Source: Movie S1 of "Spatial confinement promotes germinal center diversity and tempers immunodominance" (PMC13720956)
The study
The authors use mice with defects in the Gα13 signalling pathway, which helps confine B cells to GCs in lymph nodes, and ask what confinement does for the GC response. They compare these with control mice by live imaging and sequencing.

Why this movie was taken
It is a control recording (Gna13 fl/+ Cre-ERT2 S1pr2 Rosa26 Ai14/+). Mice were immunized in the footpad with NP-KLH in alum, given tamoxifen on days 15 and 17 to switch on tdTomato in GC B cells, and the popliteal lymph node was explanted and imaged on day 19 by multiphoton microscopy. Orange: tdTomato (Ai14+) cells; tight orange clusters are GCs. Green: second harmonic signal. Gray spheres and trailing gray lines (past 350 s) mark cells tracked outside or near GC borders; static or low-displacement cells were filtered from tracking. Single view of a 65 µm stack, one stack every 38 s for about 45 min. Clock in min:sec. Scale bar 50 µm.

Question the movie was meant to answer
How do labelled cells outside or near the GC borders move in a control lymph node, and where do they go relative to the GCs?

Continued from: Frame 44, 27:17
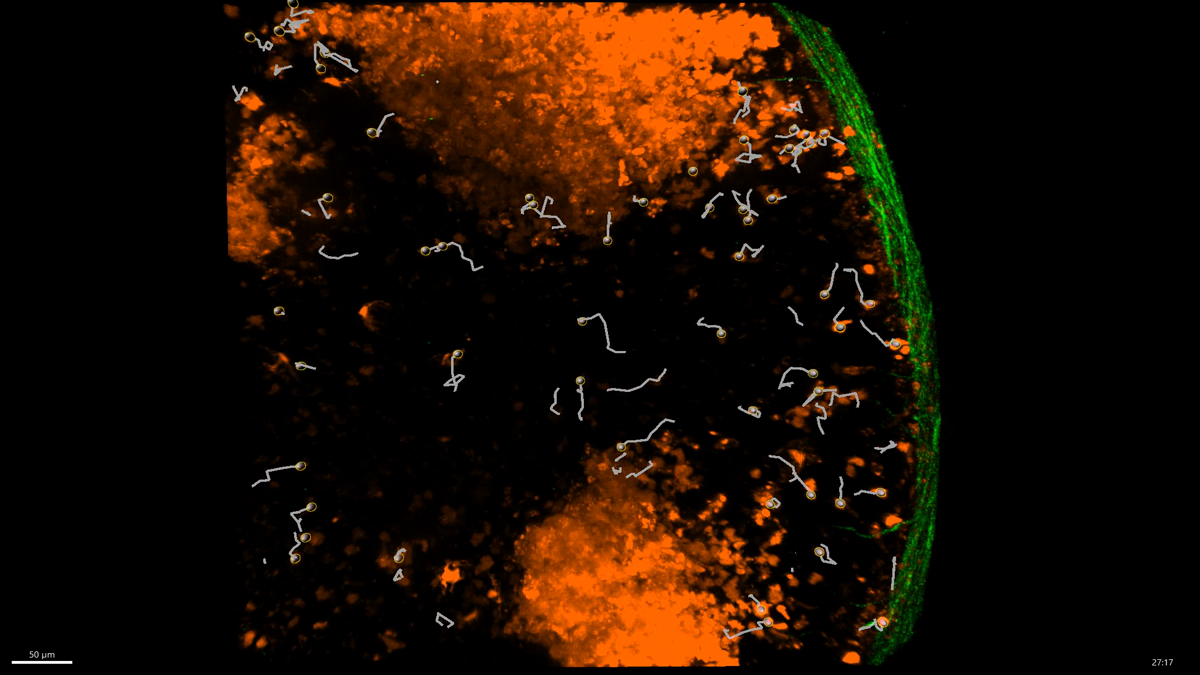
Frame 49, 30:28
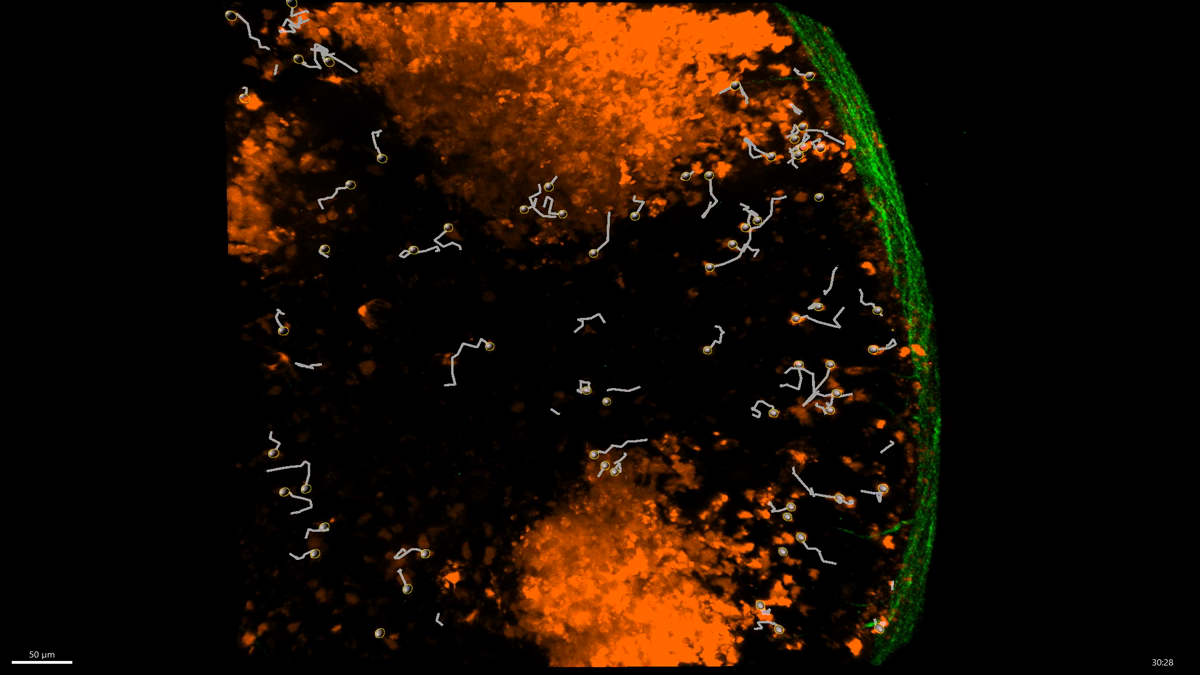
Neighbouring cells at the upper GC's capsule-side margin now move in opposite directions, so its border still allows departure and approach together. Two cells crawl about 25–30 µm outward, and one then slows close to two others already strung along that route, while the cell beside them runs a similar distance inward to the margin. A shared stromal path could line them up without a shared attractant, since such a path can carry traffic both ways; the stroma is not labelled.

At the lower GC, the cell that had nearly stopped creeps about 20 µm along and past the dim tip, so that pause was not retention. If Gα13 braking acts here, it slows cells without trapping them.

The older emigrant bends away from its run toward the upper GC and crosses another 25 µm of follicle. Near the capsule, two cells move inward, one by over 30 µm, as another heads outward. Both large GCs remain compact.

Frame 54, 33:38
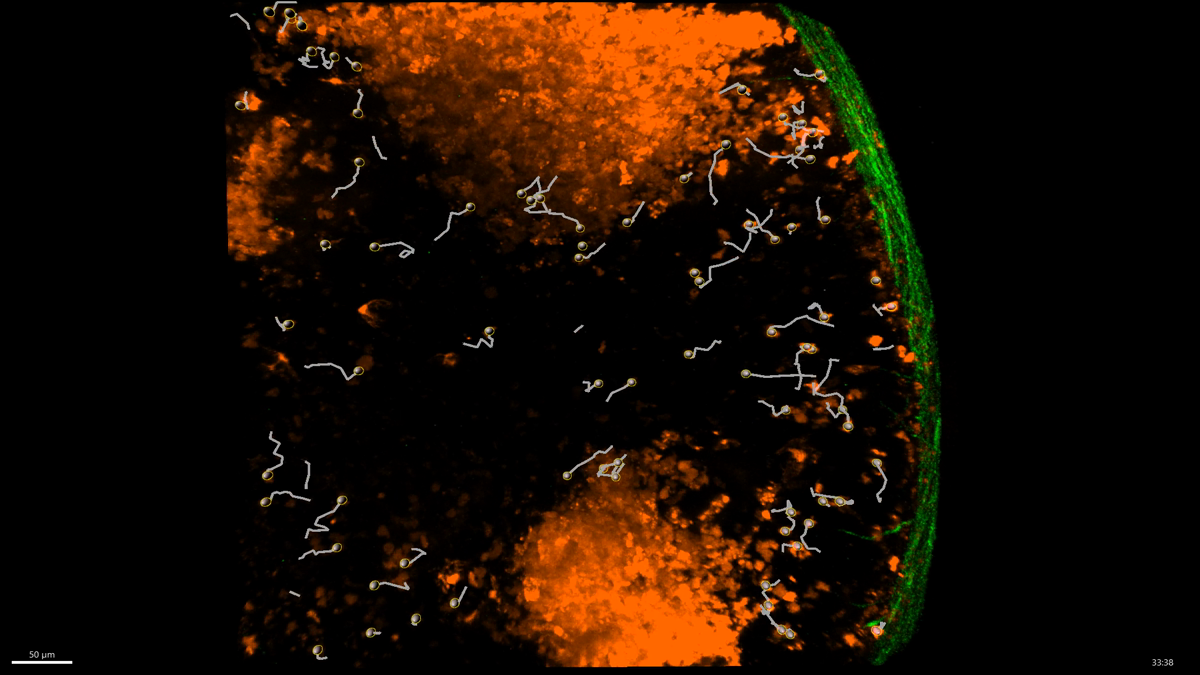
Cells around the GCs keep dispersing individually, with outward moves again outnumbering inward ones. The cell that had crept past the lower GC tip gains another 25–30 µm around its flank and stays close to the edge; this single path fits stromal contact or weak confinement better than firm trapping. Others over the tip shift little.

Below the upper GC, two cells that began close together part: one crosses about 30 µm toward the small GC side, the other about 25 µm to the upper GC's dim margin. In the gap between those GCs, a cell from the small GC's edge is now about 30 µm out and crawling toward the upper GC, still about 50 µm short. A third cell completes its inward run among the upper margin's labelled cells, while the outbound cell beside it slows.

Near the capsule, one cell crawls about 30 µm parallel to the collagen. A straight track nearby advances at about 23 µm/min, well above the usual pace, with little labelled signal under its marker, so it is probably a tracking error rather than a directed cell. Both large GCs remain compact.

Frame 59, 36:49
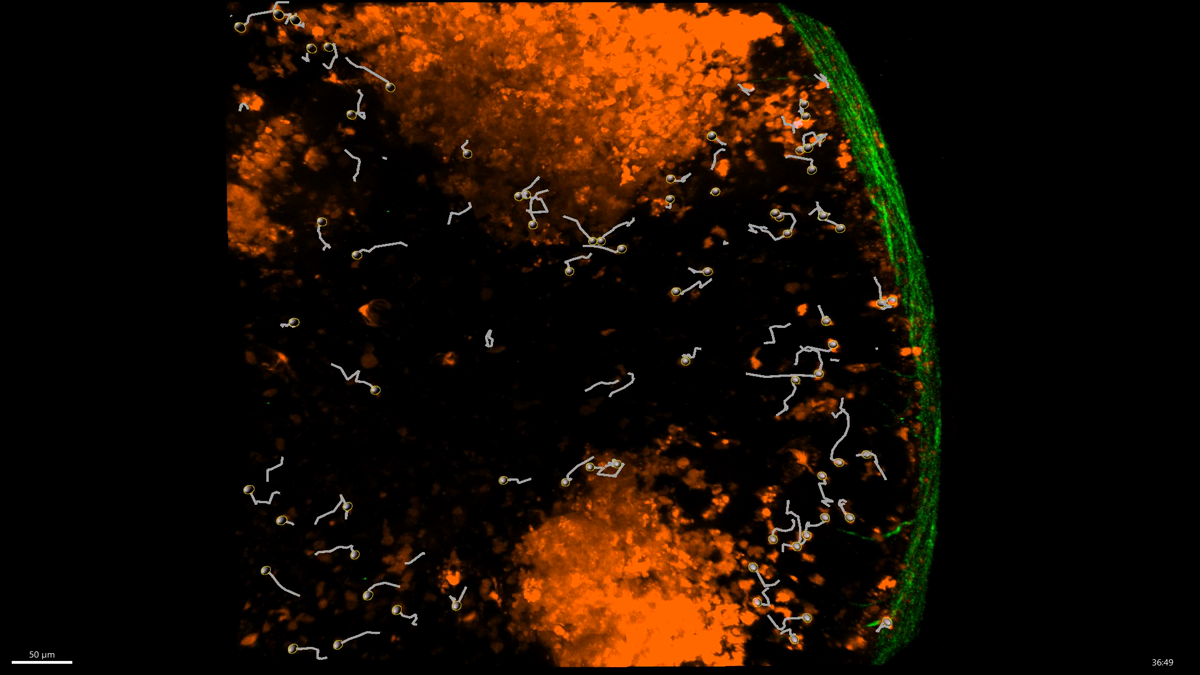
Labelled cells meeting at the upper GC's dim margin crawl past one another in opposite directions, so the border gives no common heading. Two converge along it, one covering about 25 µm, while a third runs roughly 30 µm the other way and a fourth drifts outward. Farther around, one cell runs about 30 µm over the dim flank, possibly entering. The cell crossing from the small GC turns aside, still about 45–50 µm from the upper GC, so no transfer between GCs is completed. The cell that had slid around the lower GC tip nearly stalls at the edge, compatible with local braking or contact.

On that GC's flank away from the capsule, three cells move about 20–30 µm deeper into the follicle while one nearer the border barely shifts. Such brief agreement could be chance among independent crawlers. On the ragged side, two adjacent cells separate.

Cells near the borders move across the edge as often as along it here, which argues against a general edge-guidance rule. Both large GCs remain compact.

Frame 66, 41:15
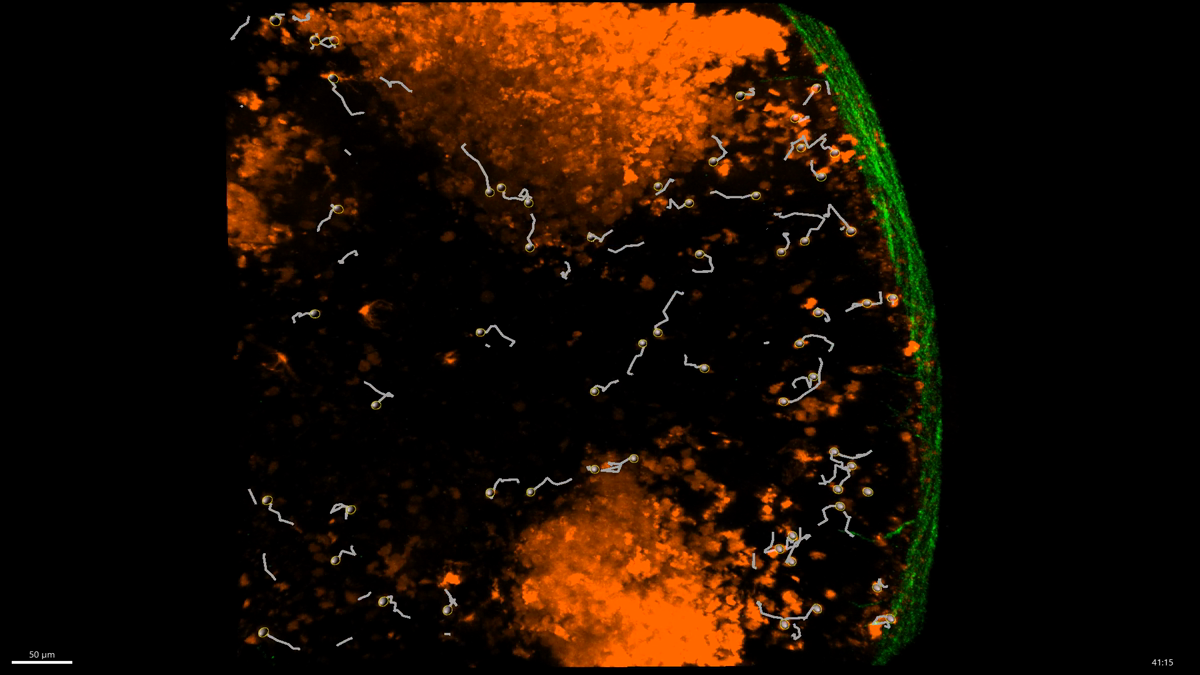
Labelled cells at the dim flank of the upper GC are now crawling outward toward its margin, so movement over that flank does not commit a cell to the GC. One travels about 35 µm and remains at the faint edge, while another drifts about 20 µm to the margin and then holds there. That pause would fit Gα13-dependent braking, but a nearby cell leaves the capsule-side margin on an almost straight 35 µm run. If a brake exists, it is permeable or acts on only some cells.

In open follicle, one cell crawls nearly 40 µm away from the upper GC while another approaches on almost the same line. Their opposed runs suggest a shared stromal path without a common attractant, although depth could separate them. Another outbound cell hooks back toward the margin.

At the lower GC tip, cells separate along the edge, one running about 30 µm away. Near the capsule, several move about 20–30 µm inward, while others approach the collagen. Both large GCs remain compact.

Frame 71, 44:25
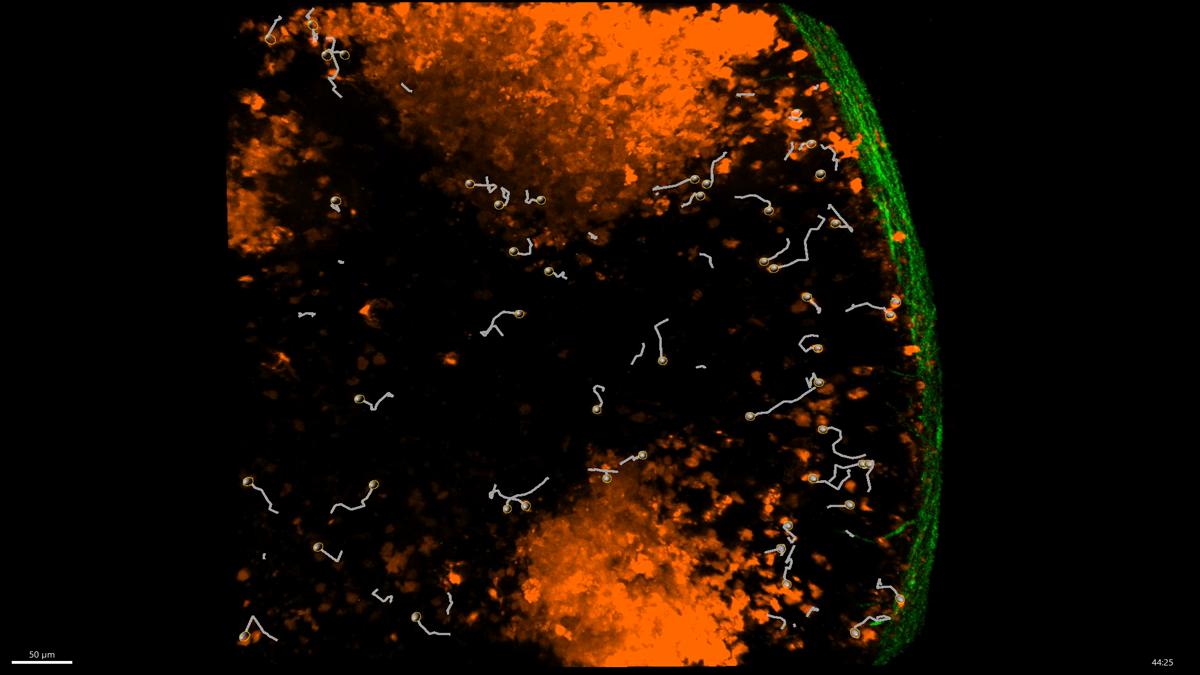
Labelled cells still meet and mix at the GC borders without committing to entry or departure. At the upper GC's capsule-side margin, one cell crawls about 30 µm along the edge and joins two others there. Beside the lower GC tip, the cell that had been running away slows as another turns back, leaving the pair close together. Contact or shared stroma could hold them there, as could Gα13 braking.

In open follicle, one cell reverses and crawls about 35 µm toward the upper GC, while the outbound one keeps going for nearly 25 µm before it pauses. The track of its oncoming partner ended about 15 µm from it, so their opposed runs are less certain evidence for a shared path. Near the capsule, several cells move about 20–30 µm inward as others reach the collagen.

After nearly 45 minutes, the upper GC's section is unchanged. The lower GC stays compact but its bright body is about a fifth smaller, and the small GC's section is down about 40%. Labelled cells have not accumulated around them, so depth drift is likelier than emptying. This control cannot isolate Gα13's contribution; comparison with pathway-deficient cells is needed.

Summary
Germinal center (GC) B cells crawl continuously, and in other work S1PR2 signalling through Gα13 restrains them and keeps them clustered. Here, with one working Gna13 allele expected, the two large GCs stay compact from 0:00 to 44:25, while scattered labelled cells wander around them. By 3:49 these cells crawl in turning, doubling-back routes, the mobile ones covering 20–40 µm in under four minutes. At 12:04 an emigrant from the lower GC tip runs into open follicle. It reverses by 17:46, runs outward again by 20:57 and nearly stalls at 33:38. Border pauses can be temporary: a cell stalled at the lower tip at 27:17 moves on at 30:28 and slides around the flank by 33:38. Tracked cells overlapping the GC edges move at roughly half to two thirds of the speed of those in open follicle (about 3–4 against 5–7 µm/min), while near-border movement has no clear average bias toward, away from or along the border. This fits random crawling with local slowing at the GC rather than attraction to it. Crowding could slow cells too, and Gα13 activity was not reported.

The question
The movie answers this partly. Tracked cells move by runs and turns in all directions. They approach, skirt and leave the GC borders, cross the follicle, and reach or leave the capsule (12:04, 20:57, 33:38, 44:25). Inward and outward moves nearly balance, with brief outward excesses (12:04, 33:38), so I see neither a general return nor a sustained exodus. No track I could follow links two GCs: a cell leaving the small GC heads toward the upper one but turns aside 45–50 µm short (36:49). Destinations remain uncertain because tracks break, overlap in a projected stack does not prove entry, and slow cells were filtered out, which exaggerates typical motility. Labelled cells outside may also include memory precursors, plasma cells or T follicular helper cells. Gα13's role needs comparison with pathway-deficient nodes.

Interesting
Labelled cells are denser near the capsule than in the central follicle, from 0:00 through 44:25. They could be GC-derived memory cells: with the same type of reporter, others saw many between GC and subcapsular sinus, some recycling to the GC [PMC9072412], and memory cells use a subcapsular niche [PMC6105623]. I am moderately sure of the pattern, less of its cause, since deeper cells look dimmer. Staining sections for memory, plasma and T cell markers would test it.

Branched bright bodies outside the GCs stay in place while lymphocytes pass. They may be resident macrophages holding engulfed tdTomato; stationary macrophages of this lineage also occur in follicles outside GCs [PMC7614509]. Immobility, apart from slow tissue drift, is fairly certain, the identity only probable. CD68 and cleaved caspase-3 staining, or a macrophage reporter, would test it.

The small GC's visible section falls by about 40% and the lower GC's bright body by about a fifth, while the upper GC does not change. Labelled cells do not build up outside, so depth drift is likelier than emptying; confidence is moderate. Both large GCs also have a persistently dimmer flank facing the follicle between them, where many tracked cells linger: possible light zones, or just deeper tissue. Labelling follicular dendritic cells and analysing the stack in three dimensions would decide both.

